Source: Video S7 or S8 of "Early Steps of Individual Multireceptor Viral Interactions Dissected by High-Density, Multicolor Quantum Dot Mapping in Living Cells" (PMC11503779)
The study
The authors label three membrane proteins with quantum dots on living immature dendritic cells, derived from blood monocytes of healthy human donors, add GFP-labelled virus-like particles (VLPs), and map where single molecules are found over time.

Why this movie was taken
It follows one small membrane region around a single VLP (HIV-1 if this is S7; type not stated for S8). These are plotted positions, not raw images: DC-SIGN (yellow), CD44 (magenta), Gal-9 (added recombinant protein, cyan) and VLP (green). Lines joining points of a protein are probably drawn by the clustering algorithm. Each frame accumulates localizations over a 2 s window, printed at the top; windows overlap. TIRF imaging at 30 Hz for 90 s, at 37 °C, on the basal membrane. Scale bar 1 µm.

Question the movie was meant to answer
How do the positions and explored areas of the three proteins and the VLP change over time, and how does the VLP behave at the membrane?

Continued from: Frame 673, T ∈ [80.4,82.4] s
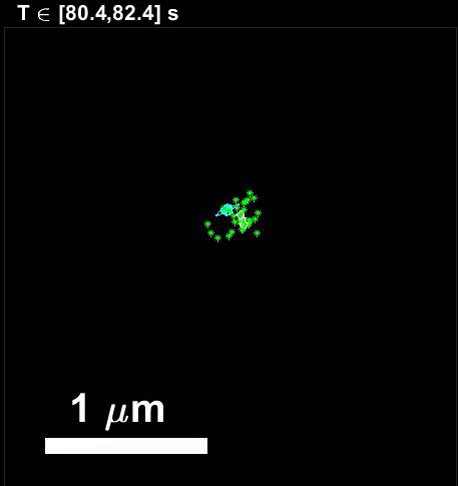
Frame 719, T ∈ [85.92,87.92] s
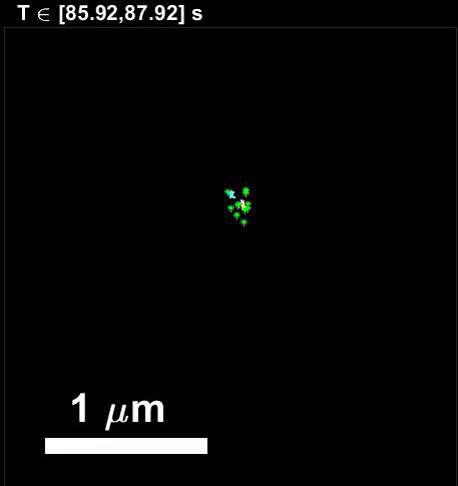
The VLP remains on the platform to the end and is detected more often: its localizations rise from about twenty to roughly forty in windows ending near 84–86 s, crowding the zone of CD44 and DC-SIGN. That is still fewer than the 60 camera frames in each window, so one particle could give them all. A particle sitting closer to the coverslip, or held by more contacts, would be detected more often. Dense VLP marks now hide CD44 and DC-SIGN, so whether those two mingle cannot be judged. The centre of the VLP marks keeps its place about 0.1 µm from Gal-9's. Gal-9 withdrew its thin reaches and compacted on its own flank.

Outlying VLP marks appeared successively about 0.38, 0.33 and 0.28 µm from CD44 between roughly 82.4 and 85.3 s. Because other marks stayed on the platform, this inward sequence could come from a second particle, though false detections remain possible.

All four signals then shrink together, with no clear new localizations after about 86–87 s. In the companion movie, patches with no VLP fade over the same windows. The data are running out; this is not VLP release or platform collapse.

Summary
An immature dendritic cell keeps DC-SIGN, CD44 and added Gal-9 in one small membrane platform, probably through reversible glycan binding and actin confinement. At 0–13 s the platform is loose, about 0.4 µm across, and its molecules make wide excursions. From the start Gal-9 lies mainly on one side of CD44 and DC-SIGN on the other, with their centres some 0.06–0.1 µm from CD44's. This order persists while each protein's explored area shrinks, so apparent mixing around 14–17 s and later sorting mostly reflect changing spread. By about 40 s each zone is near 0.1–0.15 µm across, and by 60–67 s about 0.1 µm or less. VLP localizations at about 6 and 30 s are isolated. A VLP probably reaches the platform's edge at 36–37 s, lingers from about 38 s and is repeatedly detected there until the data end near 87 s. From about 54 s its average position stays near 0.1 µm from Gal-9's, and it travels with the platform for roughly half a micrometre. VLP presence never visibly merged Gal-9 with DC-SIGN.

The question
Mostly answered for positions and areas. A broad, overlapping patch (0–2 s) becomes tighter with its order kept (16.56–18.56 s), distinct zones (35.28–37.28 s), then compact (65.28–67.28 s). The typical spread of each protein falls two- to threefold, more than half of it before the VLP lingers. The smallest areas, at 85.92–87.92 s, are unreliable because data are ending. The VLP changes from rare detection to stable association, mostly within about 0.2 µm of CD44 after 49 s; its shifts among contacts are no larger than expected from dim-GFP scatter. The companion movie of the same region offers patches without a VLP. In one, from about 40 to 87 s, CD44 tightens modestly while DC-SIGN and Gal-9 stay about twice as spread as here. The strong compaction is thus local, but it began before the VLP arrived, so a tight platform may favour capture rather than result from it. Whether the VLP binds a particular receptor is not answered, a second particle remains possible, and the points do not count receptors.

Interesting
1. The platform moves about 1.3 µm in a nearly constant direction, at roughly 15 nm/s, and the VLP later moves with it. In the companion movie several other patches move broadly the same way, at different speeds and sideways components, but a compact DC-SIGN spot barely moves from about 51 to 86 s. Simple stage drift is therefore unlikely for that period; cortical actin flow or movement of the cell could be carrying the patches. Confidence is moderate: the still spot could be a molecule stuck to the glass, and it does not cover the first 50 s. Immobile beads and actin or myosin inhibition would test this.

2. CD44 lies between the two lectins throughout, with spacing that hardly changes. CD44 may organize separate subcompartments; in other dendritic cells Gal-9 binds and organizes CD44 (PMC12456409). However, DC-SIGN also lies to a similar side of CD44 in patches without a VLP, which suggests that colour misregistration contributes. Gal-9's side varies more between patches. Confidence in a biological order is low. Multicolour beads and swapped quantum-dot colours come first, then CD44 depletion or blocking Gal-9 with lactose.

3. Outlying Gal-9 and DC-SIGN localizations recur near one another, and those in the frames shown lie ahead of the platform's path. They may mark a shared corridor. Confidence is low, given sparse points and a selected region. Compare many regions with randomized positions, while imaging cortical actin.

